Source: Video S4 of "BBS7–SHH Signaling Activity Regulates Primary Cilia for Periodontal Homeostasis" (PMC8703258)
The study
The authors compare human periodontal ligament, the tissue that holds a tooth in its socket, from teeth with and without biting contact. They then use shRNA in cultured human cells to test what the gene BBS7, which encodes a protein of a complex linked to primary cilia, does in cell migration and angiogenesis.

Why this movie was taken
It is the control for an angiogenesis assay in culture; companion movies show BBS7 shRNA and cyclopamine (a Shh pathway antagonist). Human umbilical vein endothelial cells (HUVECs) with control infection were seeded on Matrigel in a 96-well plate and kept at 37°C and 5% CO2. Green is GFP, labelling the cells; nothing else is labelled. Single panel, confocal fluorescence time-lapse, 10x objective. Time zero is about 30 min after seeding. The printed clock (days, hours, minutes, seconds) runs from 0 to about 45 h 55 min, although the paper describes 24 h of imaging; frames are about 10 min apart, judging from the clock. Scale bar 500 µm.

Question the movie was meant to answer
How do the shape, position and arrangement of control endothelial cells on Matrigel change over time, if at all?

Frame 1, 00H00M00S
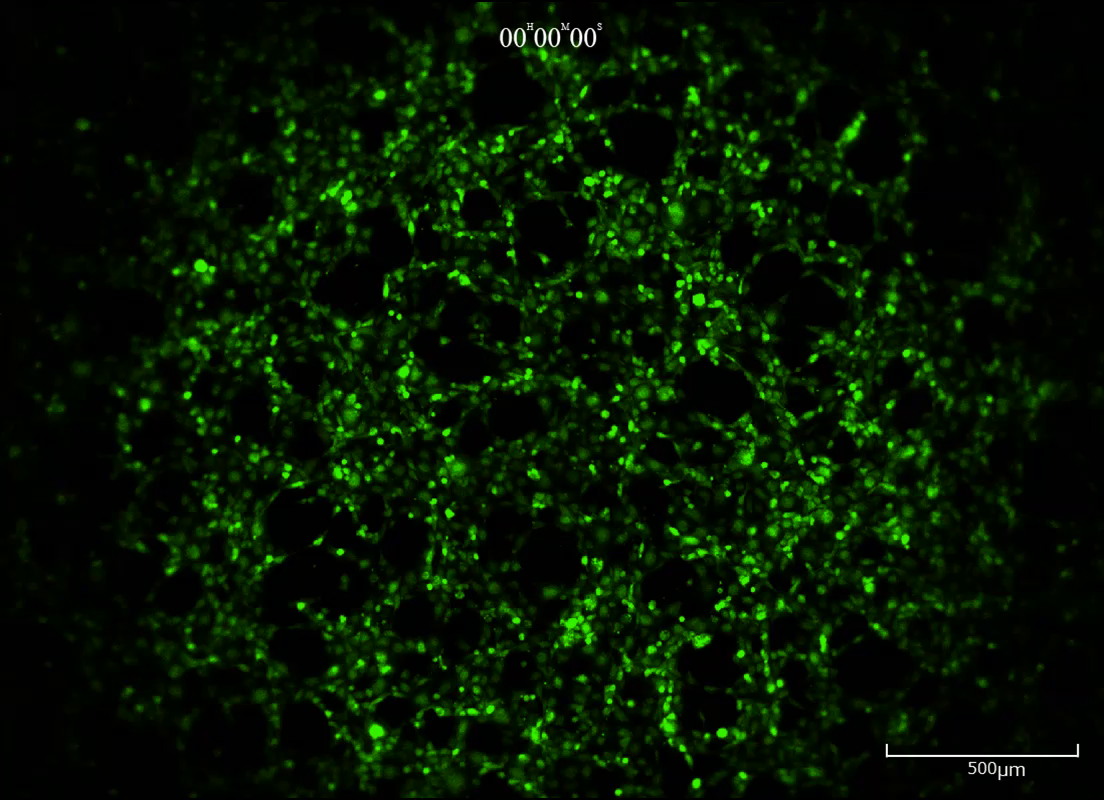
Endothelial cells from human umbilical vein are settling on Matrigel, a soft basement-membrane gel rich in laminin and collagen IV. In other work, HUVECs on this gel bind it through integrins, pull on it with actomyosin, elongate along the strained matrix and toward neighbours, and join through VE-cadherin into a mesh of cords. This happens within hours and depends mainly on migration and traction rather than division. The control infection gives the baseline against which loss of BBS7, or Shh blockade by cyclopamine, can be judged. GFP fills the cells but reports neither cilia, junctions nor Shh signalling, so shape and arrangement are the readout.

About 30 min after seeding, the cells are attached but barely organised. Most are still round or short ovals, packed in a crowded, uneven layer with some bright clumps. A minority have already become spindle-shaped, and several line up in thin strands along the edges of rounded, cell-free gaps roughly 100–200 µm across. Those strands suggest that cells have begun to pull together and open the gaps, though uneven seeding could also leave bare patches. Brightness differs widely from cell to cell, probably reflecting unequal GFP expression and cell rounding or stacking.

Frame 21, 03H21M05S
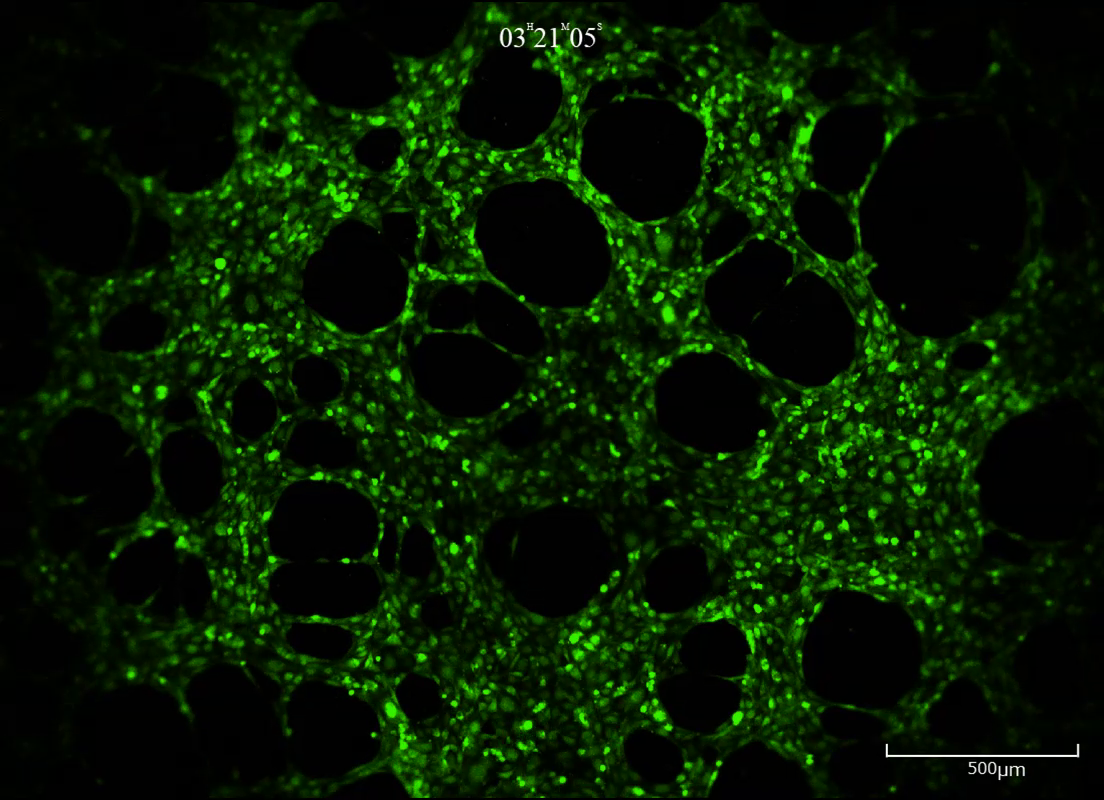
The endothelial cells are pulling together into a continuous, perforated sheet, and the gaps are opening as the cells retreat from them. Many gaps grew steadily and now measure roughly 250–350 µm across, with one near the edge of the field exceeding 500 µm. This supports active retraction, although bare patches from seeding may have set where gaps began. In other work such gaps behave as tears in the cell–gel layer, which widen as cells and gel move together under myosin contractility (PMC6834294). Cells on the rims have become spindle-shaped and lie along the margin, while most cells deeper in the sheet remain round or polygonal. The smooth, rounded rims suggest tension.

Thin cellular bridges are being tested by that tension. One spanning two neighbouring gaps thinned and broke, or faded from view, between about 1 and 2 h. It left pointed stumps and a single elongated cell stranded in line between them, so a process too dim to see may still hold that cell. Other bridges persist. Where gaps crowd together, the cells between them are squeezed into narrow cords, but broad multicellular areas remain, so the network is still immature. Rearrangement without division could explain this.

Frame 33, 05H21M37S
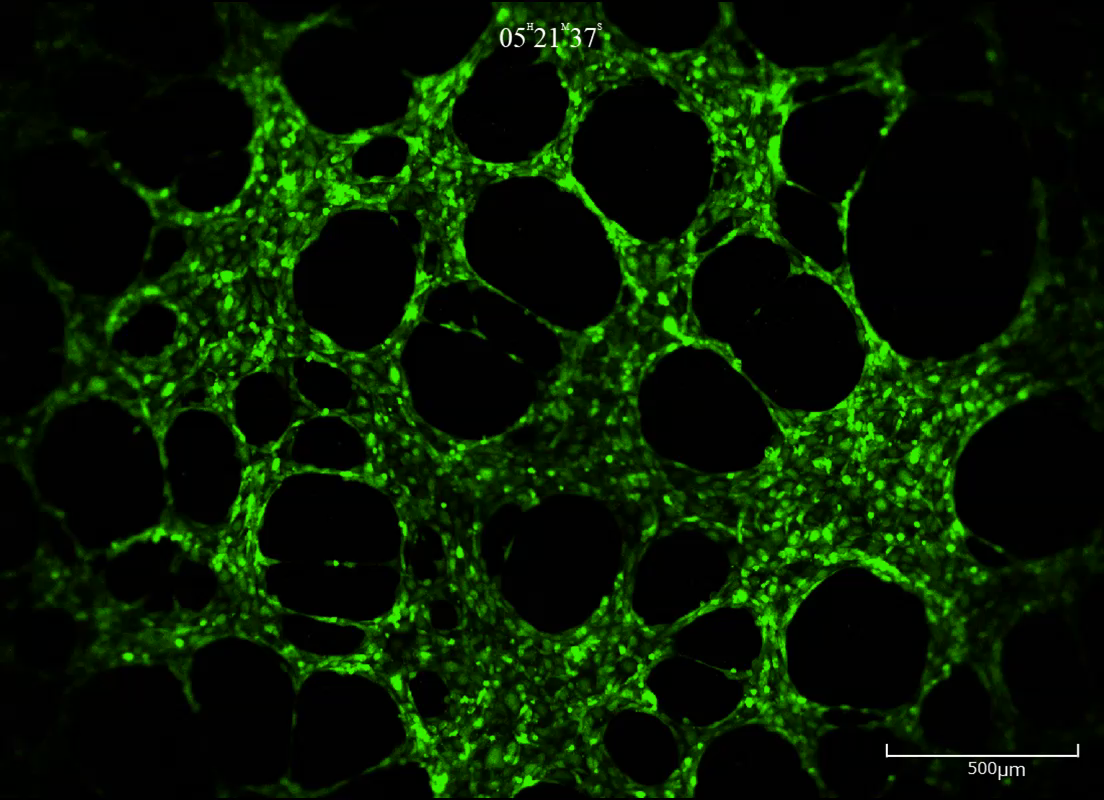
The endothelial sheet is coarsening into a network: large gaps keep widening while several small ones narrow to slits or close, as beside the largest gap. One isolated gap, below the broad right-hand junction, grew from about 310 to 370 µm across in 2 h, so its rim retreated steadily at very roughly 15 µm/h. Displaced cells are packed into brighter, denser cords and junctions, and more cells inside the sheet are now elongated rather than round. Compaction probably explains much of the brightening, though rising GFP expression could add to it.

Narrow bridges bear the cost. Cords a few cells wide have stretched to near single-cell threads, one with a lone bright cell body midway. After about 5 h the bridge across a central gap has thinned into a row of bright cell bodies with dim stretches between them, but these stay in line and do not recoil, so it is probably still tethered. The bridge bordering the largest gap keeps a faint, continuous line between its brighter ends. Actomyosin tension is probably drawing cell processes out until their GFP is hard to see, without yet breaking these links, while thicker cords stay broad.

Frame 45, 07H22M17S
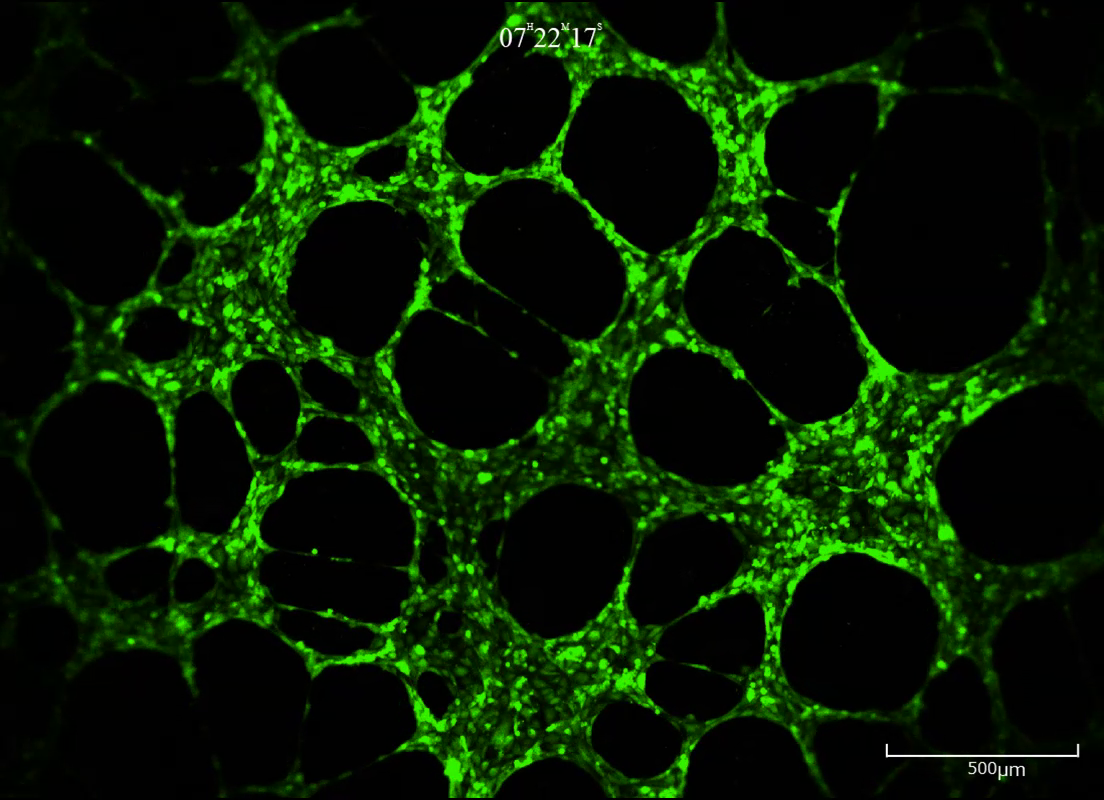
The endothelial network is still coarsening, but more slowly: the isolated gap widened from about 370 to 410 µm, so its rim retreated at roughly 10 µm/h, down from about 15. The largest gap now spans about 550 µm. Slower retreat probably means cord tension is nearing balance with the resistance of the packed cells and the gel.

Cells keep accumulating in cords and junctions, which are brighter and narrower. In the broad junction beside the isolated gap, bright cells crowd the margins while the interior looks dimmer and some of its cells more stretched. This suggests load is concentrating in the rims, though uneven thickness or focus could contribute.

The weak links mostly thin without snapping. The cord between two gaps right of centre is now nearly single-cell, and the threads crossing the lower-left gap persist. In the central gap, the cell bodies of the thinned bridge remain in line, and faint processes now join more of them, so the bridge is still bearing load rather than parted.

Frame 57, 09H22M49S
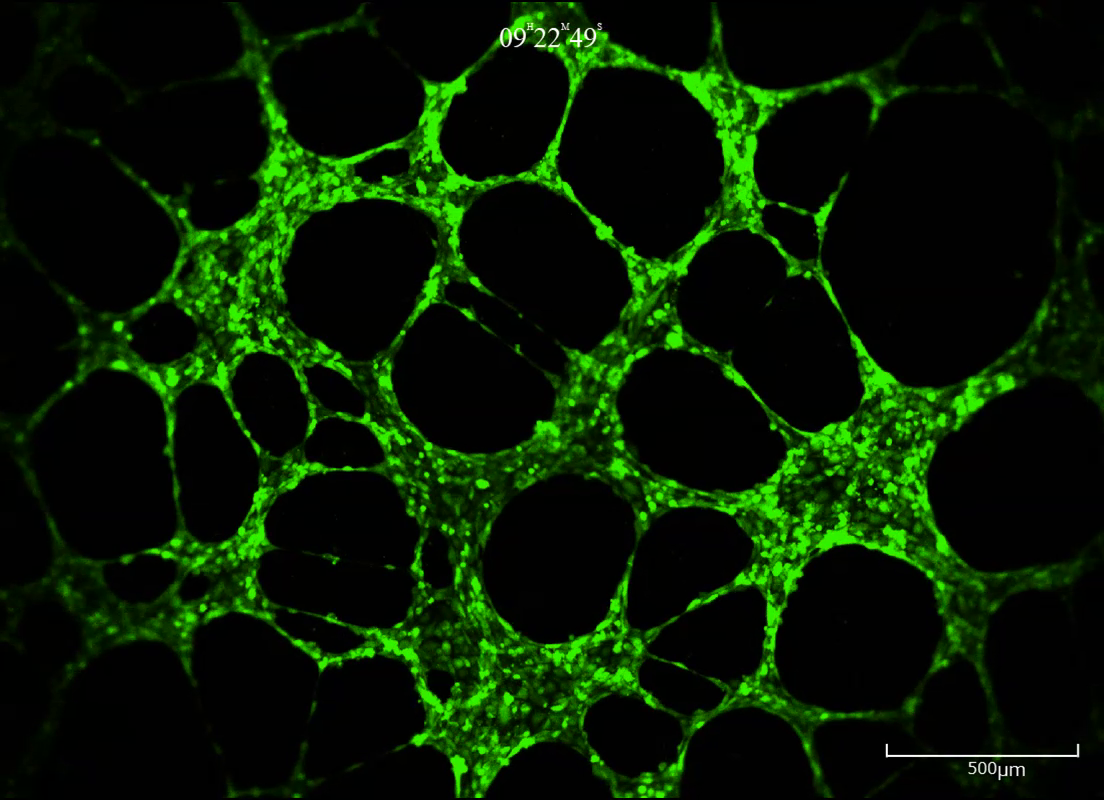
The endothelial network is settling into slow, load-balanced remodelling. The isolated gap widened only from about 410 to 435 µm, so its rim retreated at roughly 5–6 µm/h, about half the previous rate, supporting the idea that tension is nearing balance. That balance is uneven: cells around the largest gap withdrew faster, widening it from about 555 to 610 µm. The branched cord on its inner side was displaced toward the smaller neighbouring gap, which narrowed. Probably tension differs between the two sides, so large gaps gain at the expense of small ones; one tiny gap at lower left has nearly closed.

The thin links hold, or at least do not recoil. The narrow cord right of centre persists with cells still strung along it, so thinning need not end in rupture. The two strands crossing the central gap have drawn closer, and the cells of the lower one are now joined by a continuous fine process. The upper arm of the branched cord beside the largest gap has faded from view along part of its length, but its ends stay in line, so a dim tether probably remains. Cells also keep compacting into brighter cords and junction margins, consistent with continued migration and traction.

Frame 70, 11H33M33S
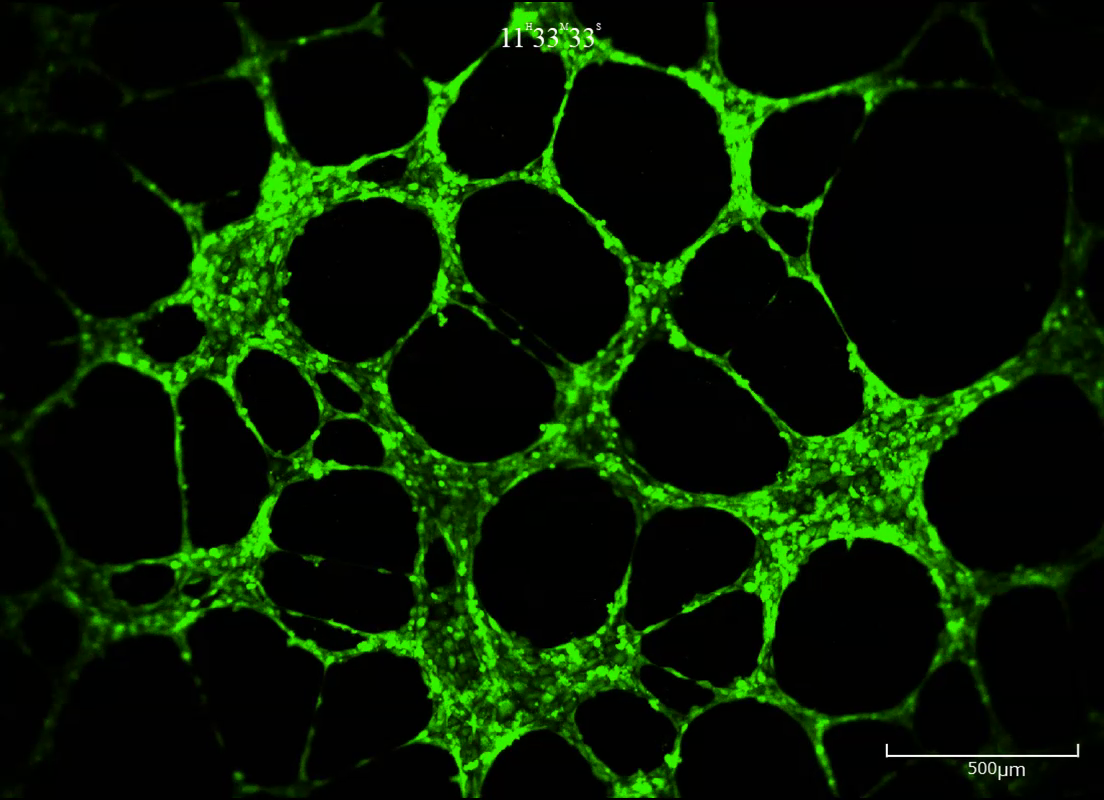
The endothelial network keeps coarsening by compaction rather than by gaining or losing links. The clearest change is in the broad upper-left junction, where the cells drew their outer margin inward by roughly 40 µm and packed into a brighter mass. Neighbouring gaps expand into the space they left, so contraction probably moves cells from loose sheet into dense nodes, with rising GFP expression a lesser possibility.

Cells around the largest gap retreated almost as fast as before, widening it from about 610 to 670 µm, whereas the isolated gap gained only about 15–25 µm. Overall balance is therefore still only local. Several small gaps narrow further.

The strands crossing the central gap draw still closer without recoiling, consistent with coalescence under tension. The long cord at left has thinned yet holds.

A few round cells now protrude from cord margins into the gaps. They may be losing adhesion or being squeezed out; GFP alone cannot show whether they are dying.

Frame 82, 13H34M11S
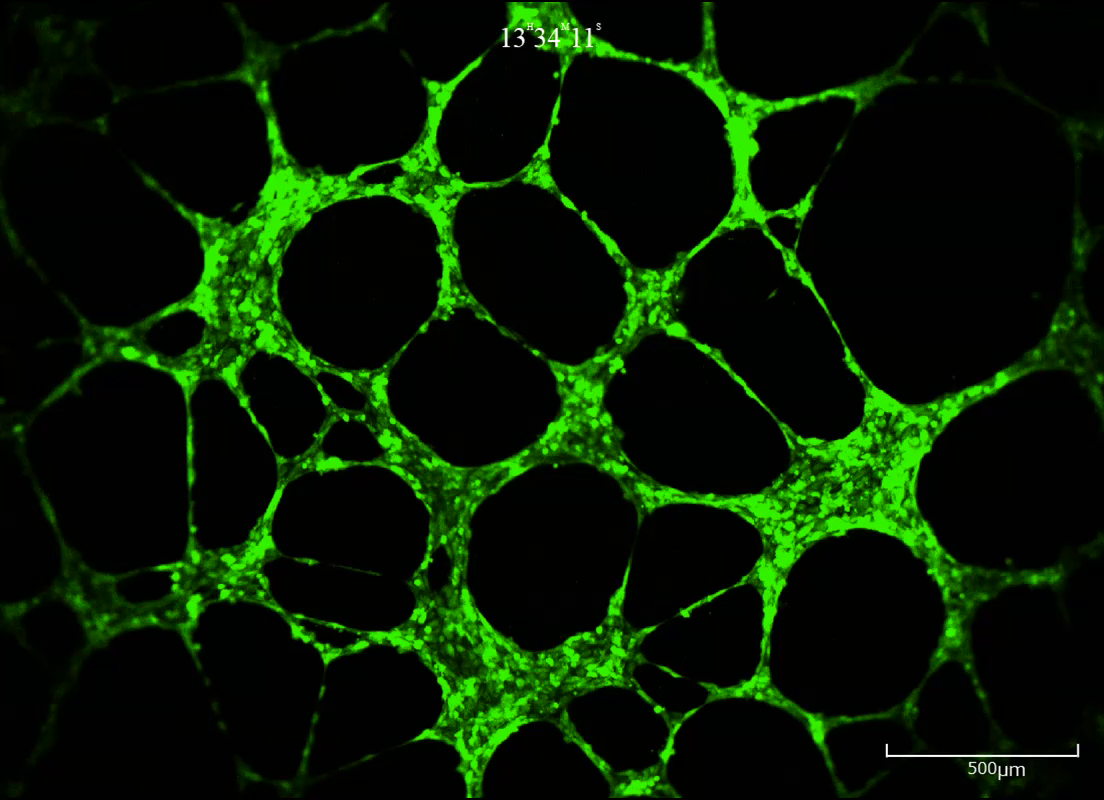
The endothelial network is now merging links as well as compacting. The two strands crossing the central gap have zipped into one fine, apparently continuous cord along the gap's border. Neither recoiled, so tension and cell–cell adhesion probably drew them together. At the outer margin of the broad upper-left junction, a small gap closed as the junction edge and the thin thread spanning it came together. The elongated cell on that thread now lies almost against the junction, so this link was absorbed rather than snapped.

Coarsening continues without a clear slowdown at the largest gap, which widened from about 670 to 720 µm while the small gap on its inner side shrank further. A tiny gap at lower left has filled with cells.

Cells strung along the thin links are straightening with them: the cord right of centre is smoother and less beaded, and bright bodies on the lower-left thread have flattened. Several protruding round cells are no longer distinct. Some may have re-spread into the cords, which would weaken the idea that they were all being shed.

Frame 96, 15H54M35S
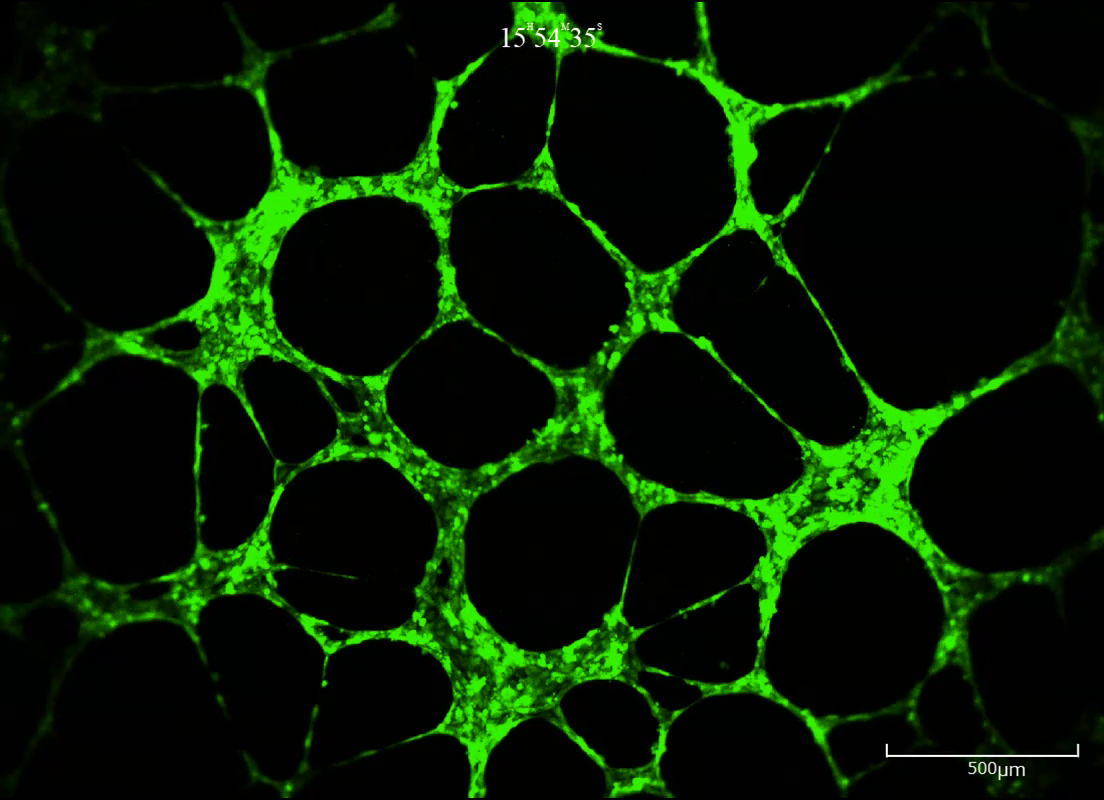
The endothelial network is simplifying by zippering: cells on neighbouring strands join, and the small gaps between them disappear. At the top of the round gap beside the broad upper-left junction, the strand enclosing a slit has merged with the main cord, and at lower left another strand has largely folded into its parent cord. In the cluster below that round gap, the lower hole has almost filled and the upper is now a slit. Probably tension straightens the strands until cell–cell contacts, perhaps through VE-cadherin, can lock them together.

Large gaps keep gaining. The largest widened from about 720 to 780 µm while the small gap inside it narrowed, and the long left cord shifted roughly 20 µm toward its smaller side. The isolated gap below the right-hand junction barely grew, so its surrounding forces seem nearly balanced. Cells in the broad upper-left junction still pull its outer margin inward.

Most thin links hold. The thread crossing the lower-left gap now shows only its near half, ending in an elongated cell; it may have parted, or its far half may be too dim to see, and the lack of recoil favours the second.

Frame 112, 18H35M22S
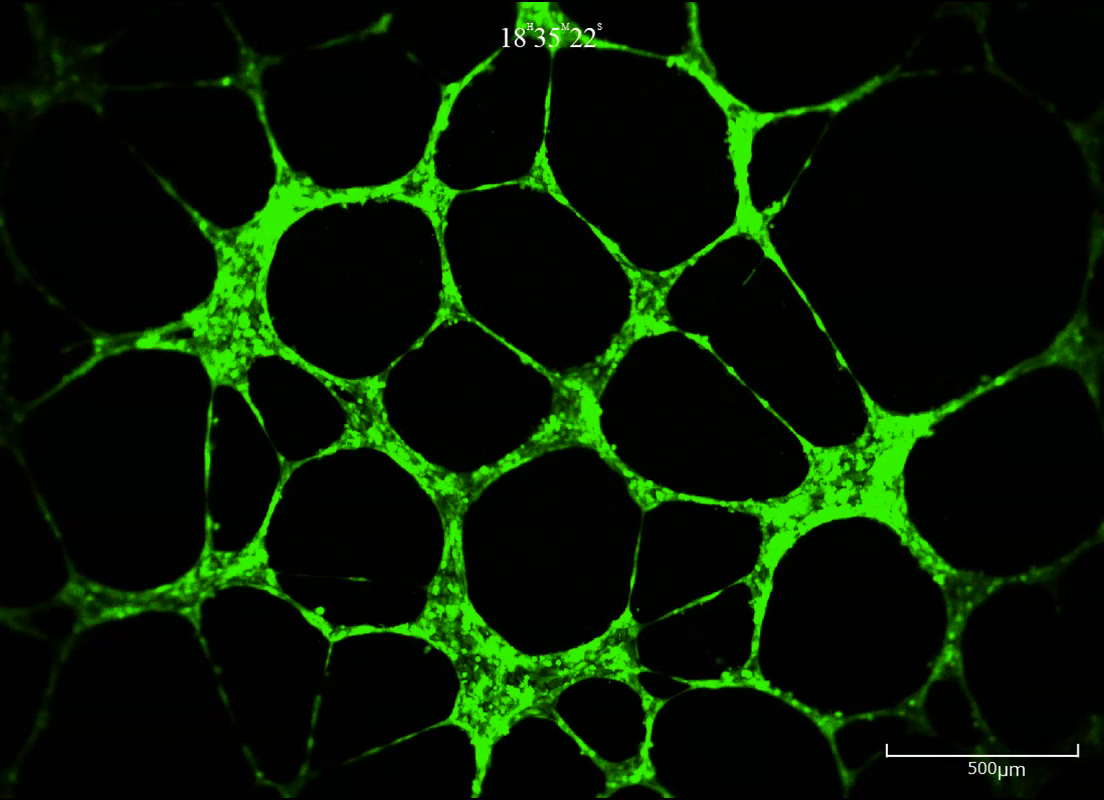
The endothelial cells are now mainly sealing the small holes inside their cords and junctions. In the cluster below the round upper-left gap, the remaining slit closed by the end of the interval. A pinhole in the cord below and a slit in the strand beneath the lower-left gap vanished by about 17–18 h, and so did the small hole at the base of the branched cord beside the largest gap. The pinholed cord also narrowed sharply, and its cells look more aligned lengthwise. Probably tension draws the strands together until cell–cell contacts lock, while cells shift along the cord toward its ends.

The bias toward large gaps persists: the strand beside the largest gap moved roughly 35 µm inward over its small neighbour, and the long left cord shifted about 25 µm toward its smaller side. The isolated gap gained only about 15 µm.

The thread crossing the lower-left gap has stayed straight without recoiling, and a faint process now projects from the far wall in line with it, so a dim tether probably remains. The cell stranded where an early bridge failed has become visibly joined to the cord above by a fine process since about 17 h. The other thin links also hold, so simplification here came from closure rather than visible rupture.

